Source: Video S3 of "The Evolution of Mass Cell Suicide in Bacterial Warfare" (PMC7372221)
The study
The authors expose E. coli to DNA-damaging protein toxins (DNase colicins) made by a competing strain, and use two-colour fluorescence time-lapse microscopy to follow how individual cells respond and what becomes of them.

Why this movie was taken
It is part of the single-cell supernatant exposure assay. The cells are E. coli BZB1011 carrying the natural colicin E2 plasmid (operon for the toxin, its immunity protein and a lysis protein) and a reporter plasmid, pUA66-PcolE2::gfp. They sit on an LB agarose pad containing propidium iodide and a 1% dilution of sterile supernatant from a colicin E8-producing strain, at 37°C. Single panel, epifluorescence overlaid on phase contrast. Green: GFP made from the colicin E2 promoter, reporting promoter activity. Magenta: propidium iodide, a DNA dye that enters only cells with a compromised membrane. One frame every 5 min for 4 h; clock in hours and minutes. Scale bar 10 µm.

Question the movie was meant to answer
How do individual cells carrying the colicin E2 plasmid respond to the foreign colicin over time, in growth, green signal and magenta signal, and how much do cells differ?

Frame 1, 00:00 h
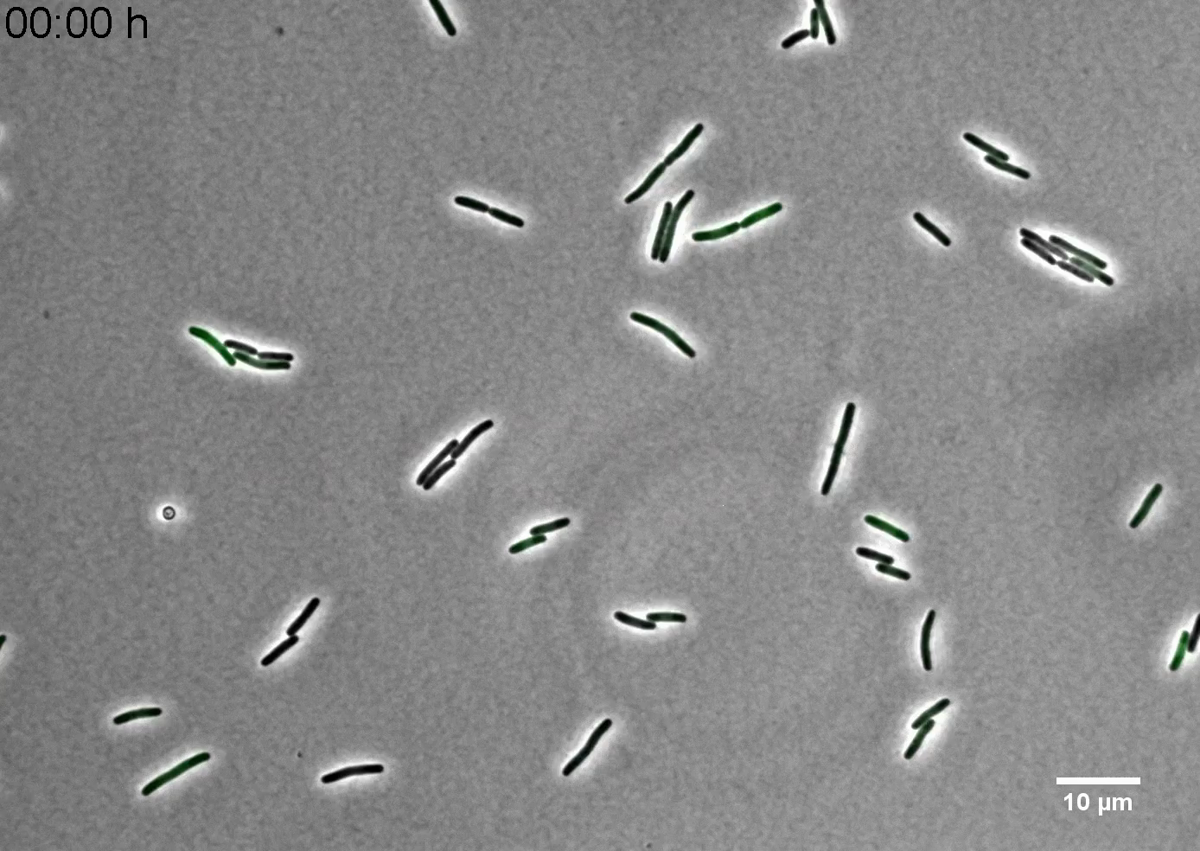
These E. coli are armed: each carries the colicin E2 operon, encoding a DNase toxin, the immunity protein that neutralises it and a lysis protein that helps release it. From other work, LexA normally represses this promoter; DNA damage activates RecA, LexA cleaves itself, and the operon switches on as part of the SOS response, which also blocks division. The foreign toxin, colicin E8, enters through the BtuB receptor and the Tol system and cuts chromosomal DNA. The E2 immunity protein is a poor match for E8, so these cells should be largely unprotected. The experiment asks whether a competitor's toxin triggers the cell's own attack, reported by GFP, and whether growth stops or the envelope fails, letting in propidium iodide.

At the start, the population looks intact and recently growing: cells are smooth rods, many in end-to-end or side-by-side pairs or small groups left by recent divisions, and none shows propidium iodide. GFP is low but uneven, even between touching neighbours, with a few cells distinctly brighter. That spread probably reflects promoter leakiness, occasional spontaneous SOS or reporter copy number. Because the toxin is already in the pad, very early induction cannot be excluded, though GFP must be made and mature before it shows.

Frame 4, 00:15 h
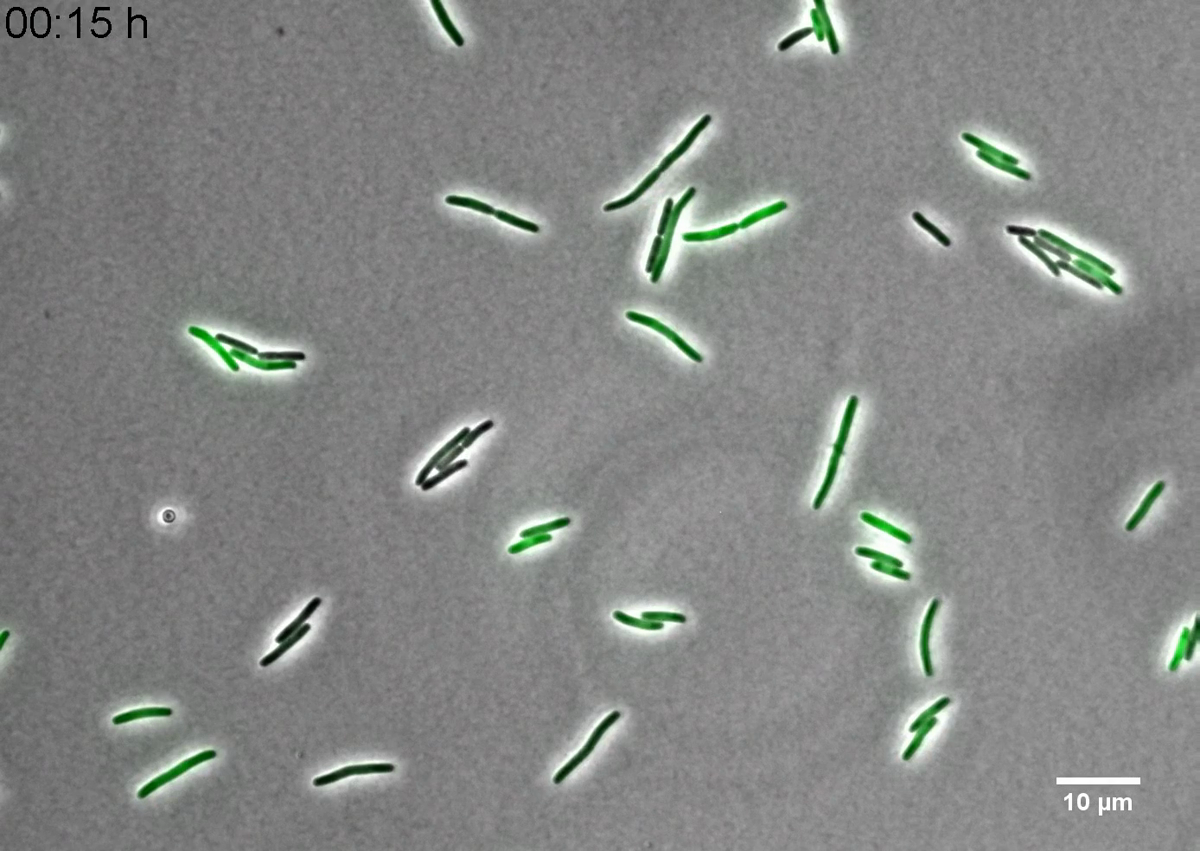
Most cells have now switched on the colicin E2 promoter. The GFP reporter is already brighter at 5 min and climbs steadily to 15 min, as expected if E8 has entered, cut DNA and triggered LexA cleavage. Since GFP must be made and fold first, induction probably began around or before the first frame, strengthening the earlier suspicion.

The cells keep building mass meanwhile: most lengthen, by anything from about a tenth to a third, and paired sisters slide past one another. One cell in a side-by-side pair shows a new midcell gap, probably a division already under way that escaped the SOS block.

Responses differ widely. A few cells stay dim, and touching neighbours diverge. One isolated dim rod hardly grows, yet another dim cell elongates strongly, so low GFP does not simply mean arrest. Unequal toxin uptake, damage or reporter copy number could each explain this. No cell takes up propidium iodide, so envelopes remain intact.

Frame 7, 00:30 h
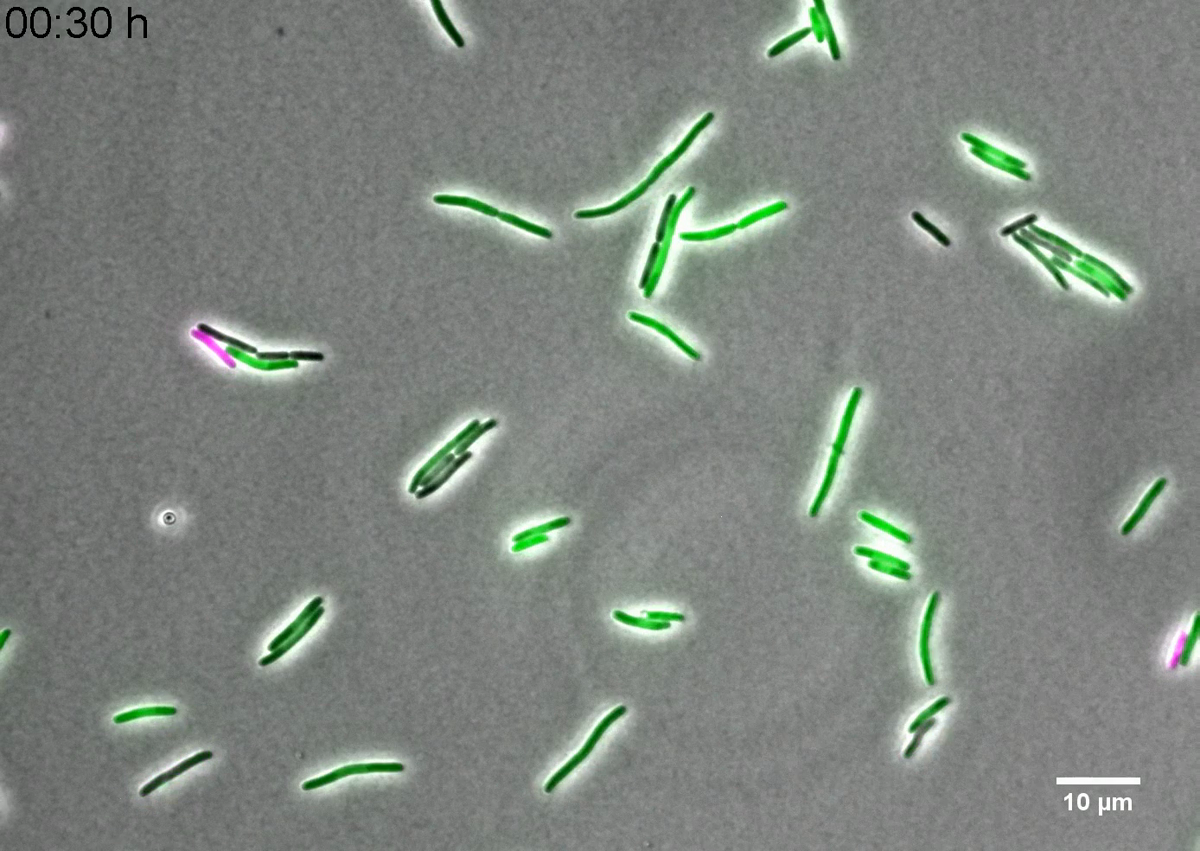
The induced cells are starting to lyse, while the remaining dim cells catch up in GFP. Two bright cells, one in a small cluster and one at the field edge, lose their GFP and stain with propidium iodide by 25 min; the edge cell is already partly stained at 20 min. By 30 min two more have abruptly lost GFP but show little or no stain. Their rod shape persists, so the envelope probably becomes leaky rather than falling apart, letting GFP escape before dye on the DNA becomes visible. The lysis protein of the E2 operon is the likely cause, which would also free colicin, but lethal E8 damage is not excluded.

One bright member of an isolated pair does something different. Between 25 and 30 min it shortens by about a fifth, drawing back from the pole beside its sister and leaving a small rounded remnant there, yet it keeps its GFP and stays unstained. It has probably lost turgor and some material at that pole.

Growth now splits the population: several of the brightest rods have nearly stopped lengthening, while moderately bright ones still elongate. Several formerly dim cells have switched on, so their induction was delayed. The isolated dim rod stays static; dim cells beside the first lysed cell keep growing, and one appears to divide, suggesting little SOS activity.

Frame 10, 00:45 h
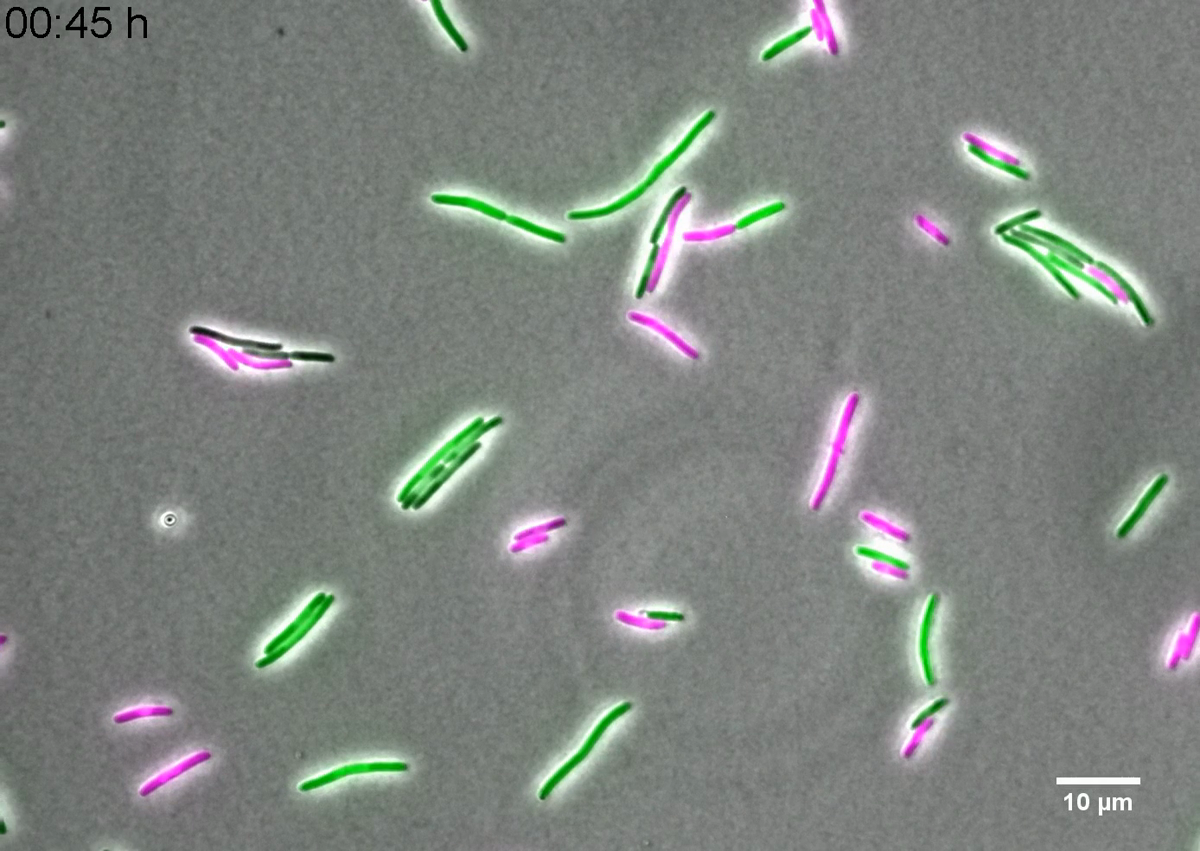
Lysis now sweeps through the strongly induced cells: many of the brightest rods have lost GFP and stained with propidium iodide, leaving about two-fifths of the population permeable. Both cells that were faint at 30 min stain by 35 min, and the bright cell in the first lysed cluster fades a frame before staining, so GFP escape can precede visible dye by about 5 min. The long end-to-end pair shortens by about a tenth at 40 min while still bright, then stains at 45 min, consistent with turgor being lost before the membrane lets protein or dye cross.

High expression followed by leakage fits accumulation of lysis protein to a threshold, though timing is not fixed: one half of an end-to-end pair lyses at least 10 min before the other. The shortened paired rod stays unstained, somewhat dimmer, while its bright sister stains by 45 min.

The isolated dim rod shortens, pales and stains by 40 min after only a slight rise in GFP. A little lysis protein may suffice there, its reporter may under-report, or E8 damage may kill it directly. In the companion movie, cells lacking the E2 plasmid do not visibly stain in the same supernatant, which weakens the last idea.

Survivors are mainly moderate or late inducers; several still elongate, and the compact central group brightens. Dim cells beside the first lysed cell keep growing.

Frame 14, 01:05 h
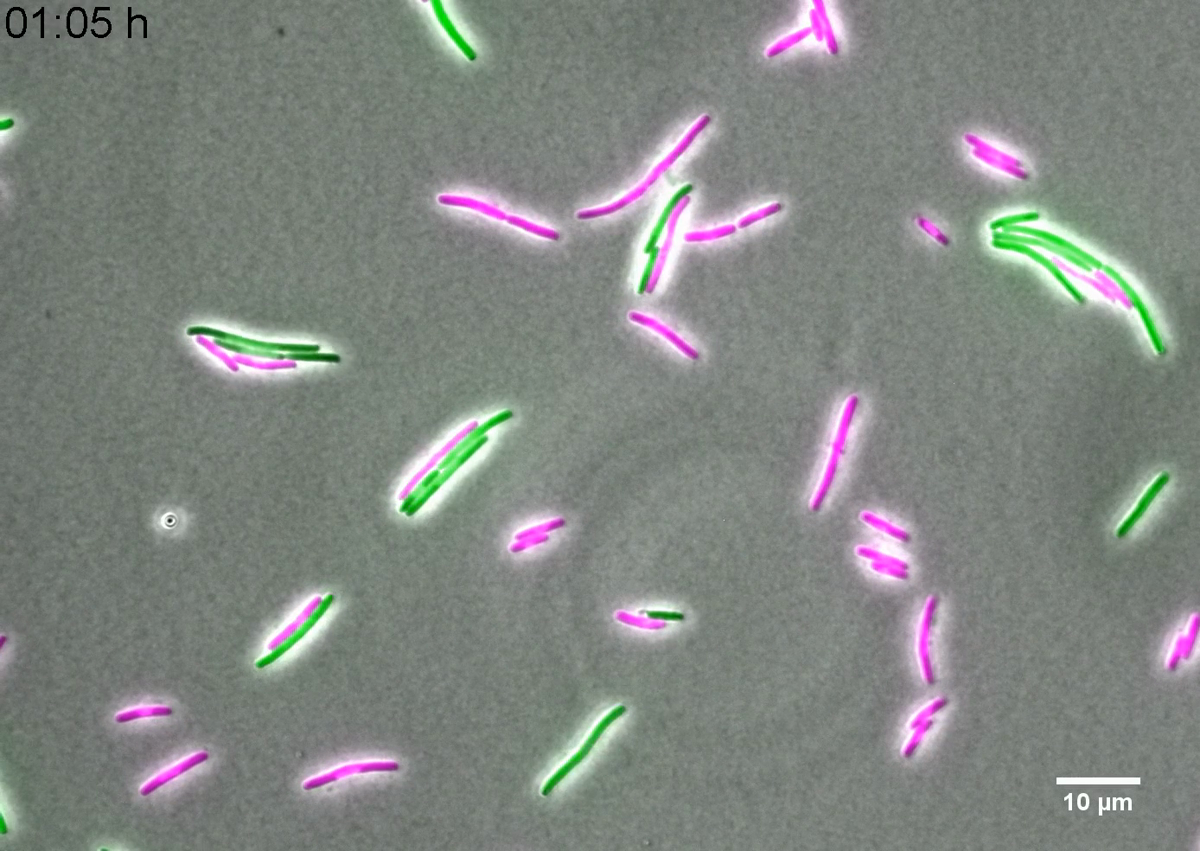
The second wave of lysis now takes the moderate inducers, while the slowest responders finally switch on. About a dozen more cells lose GFP and stain with propidium iodide, including most of the long filaments. Shrinkage again comes first: the left-hand end-to-end pair is already about a tenth shorter at 55 min while still bright, then loses GFP and begins to stain by 60 min. The inner membrane probably loses turgor through small leaks before proteins and dye cross visibly. A still-GFP-positive lower rod has just shortened similarly and may lyse next.

One filament shows where its contents leave. At 50 min a patch of GFP lies against its flank as the cell empties and begins to stain, and a small speck remains there afterwards. Cytoplasm therefore probably escapes through a local breach or bleb in this cell, not evenly along the envelope.

The dim cells beside the first lysed cell keep elongating and now gain GFP, so their induction was delayed, not absent. Whether late toxin uptake, slower damage or colicin from lysed neighbours explains this is unresolved. The right-hand cluster also brightens and lengthens while losing members. The isolated rod at the right, a slow but steady inducer, stops lengthening. The shortened paired rod neither grows nor stains and dims slightly, so losing turgor does not always lead promptly to permeability.

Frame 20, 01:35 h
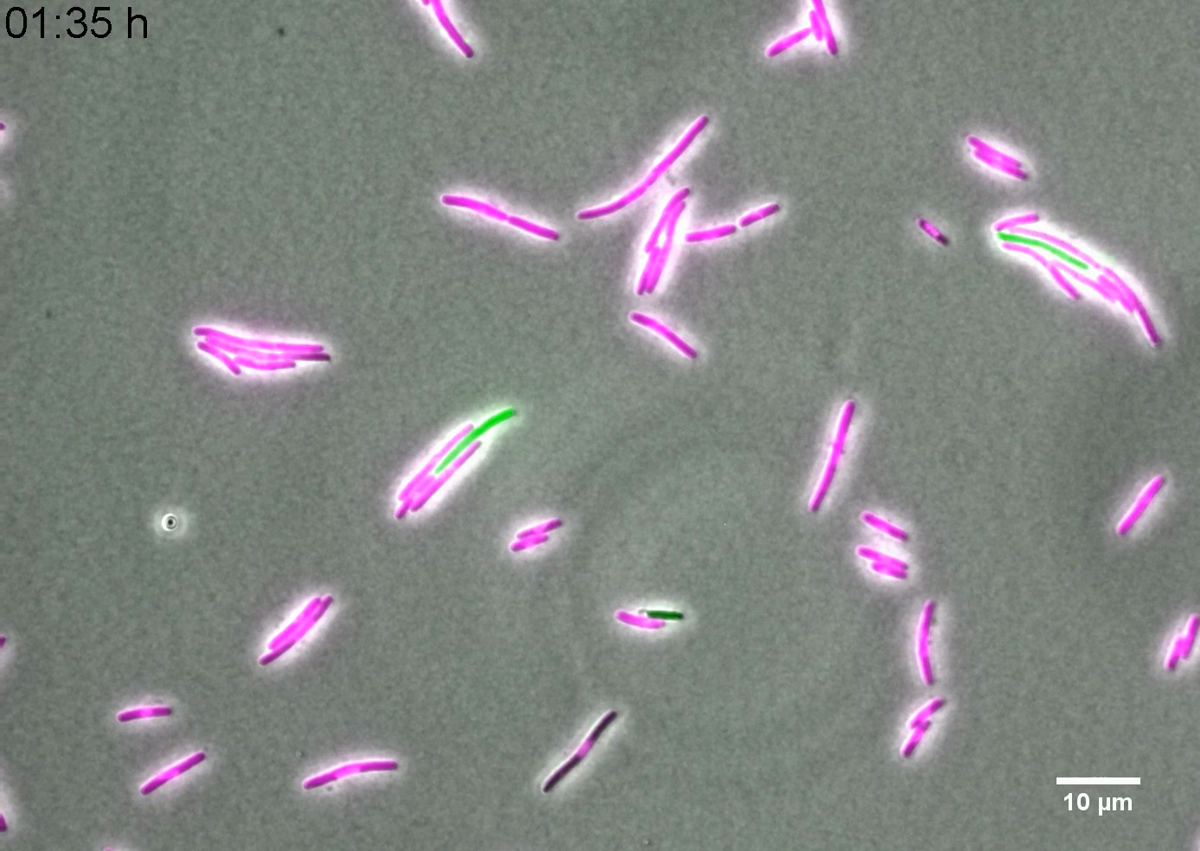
Lysis is now nearly complete: only three cells visibly keep GFP and exclude propidium iodide, one bright filament in each of the compact central and right-hand clusters and the shortened paired rod. The late inducers in the first lysed cluster brighten until about 01:20, then lose GFP and stain between 01:25 and 01:35, shortening by roughly a tenth. They repeat the early cells' sequence, so much of the variation probably lies in when the operon switches on, followed by a delay while lysis protein accumulates.

The lower rod that had shortened leaks and begins staining by 01:10, supporting turgor loss before visible permeability. Its dye then fades toward both ends, leaving a midcell remnant; the small isolated dead rod also dims. DNA is probably being degraded or lost, plausibly by colicin DNase, though bleaching is possible.

The isolated rod at the right shortens by about a tenth while still bright and stains by 01:20. Its GFP had climbed slowly from the first minutes, so a slow rise, as well as a late start, can delay lysis. The paired rod remains unstained and static.

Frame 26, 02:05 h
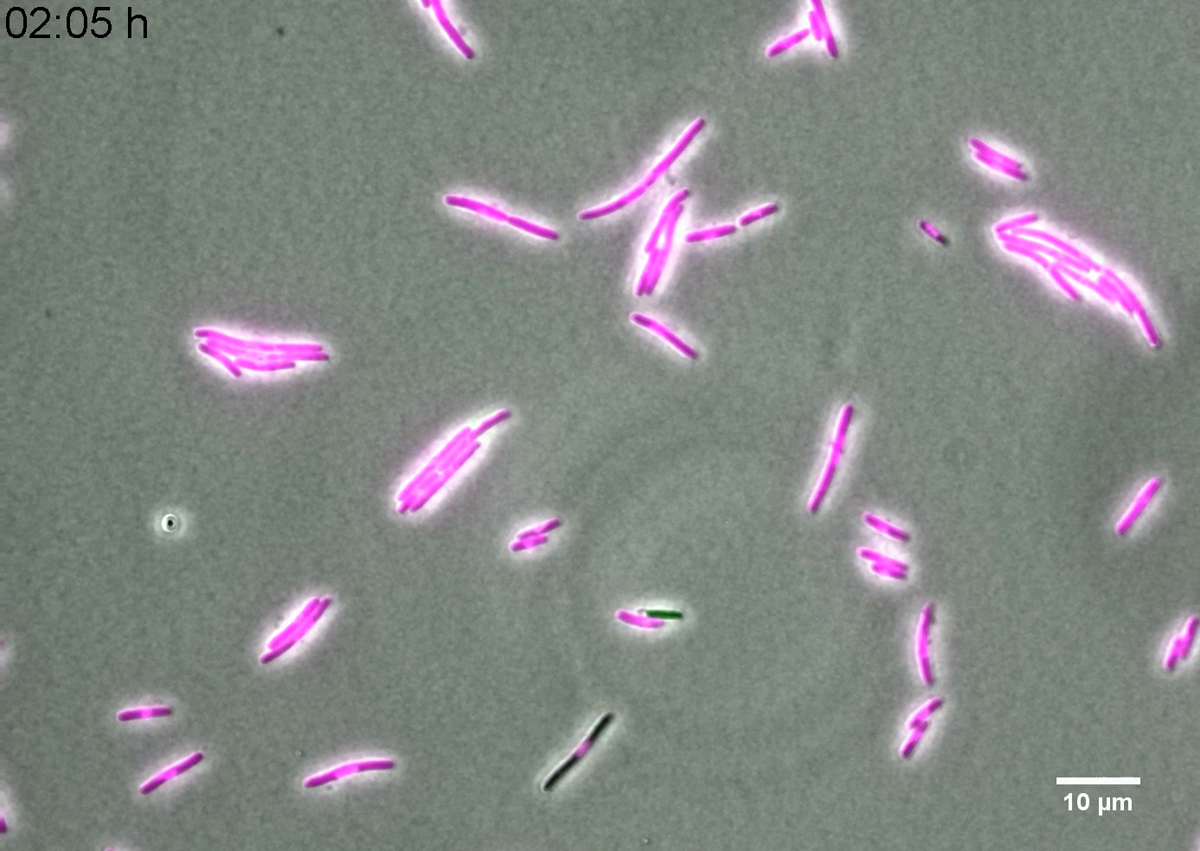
The last two strongly expressing filaments now lyse, leaving one visible cell that keeps GFP and excludes propidium iodide. The right-hand cluster's filament loses GFP and stains by 01:40. The filament protruding from the compact central cluster stays bright at 01:40, is almost empty of GFP and only faintly stained at 01:45, then stains clearly by 01:50. Even the latest strong inducers thus follow the same route, fitting delayed induction, not escape.

The paired rod neither grows nor empties abruptly beside its dead partner, and its GFP sinks slowly. Before it shortened at 30 min it was about as bright as cells that lysed, so weak induction does not explain its persistence; its leak may have stalled or resealed. The missing stain alone is not proof of a closed membrane, because the permeable lower rod is nearly dye-free outside midcell. The GFP it retains is the better sign.

Dead cells keep their rod shape, so the wall outlasts the permeability barrier. The lower rod's dye recedes further to a midcell remnant, while most other corpses stay bright under the same illumination. This weakens uniform bleaching as the explanation and favours cell-specific DNA degradation or loss, though the nuclease is unknown.

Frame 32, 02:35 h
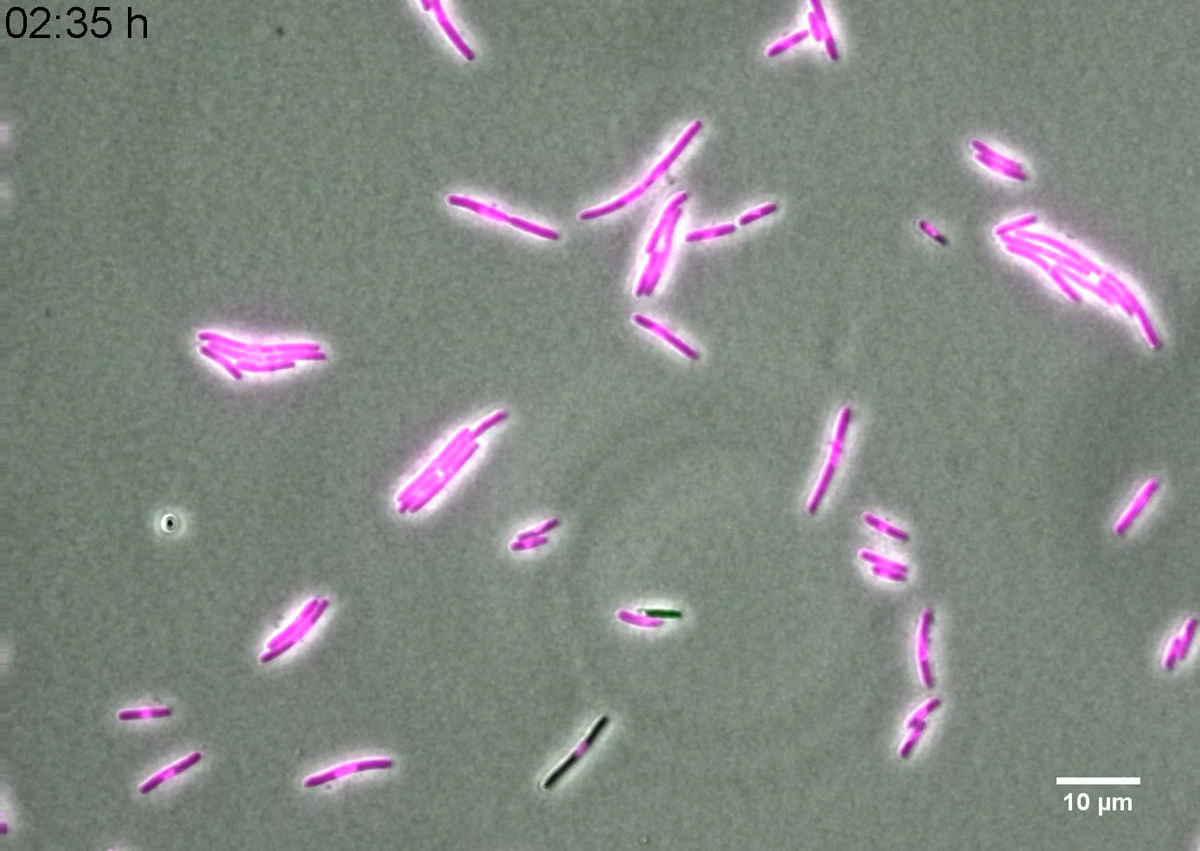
The population has reached its end state: no further cell lyses in this half hour and none resumes growth. The shortened paired rod is still the only visible cell that retains GFP and excludes propidium iodide. It does not lengthen, and its GFP fades by about a fifth, so it looks arrested rather than recovering, with little new synthesis and perhaps a slow leak or bleaching. Its viability cannot be judged from dye exclusion.

The dead cells change slowly. Several isolated corpses lose some propidium iodide signal, more evidently toward their ends, leaving brighter central patches, and the lower rod keeps only its small midcell remnant. This fits continued DNA degradation or compaction inside permeable cells, but the dimming is widespread, so bleaching may also contribute. The lower rod and some long filaments also shorten by a few percent, as if the wall were still relaxing after turgor loss. No corpse fragments, so the wall still holds the dead cell's shape.

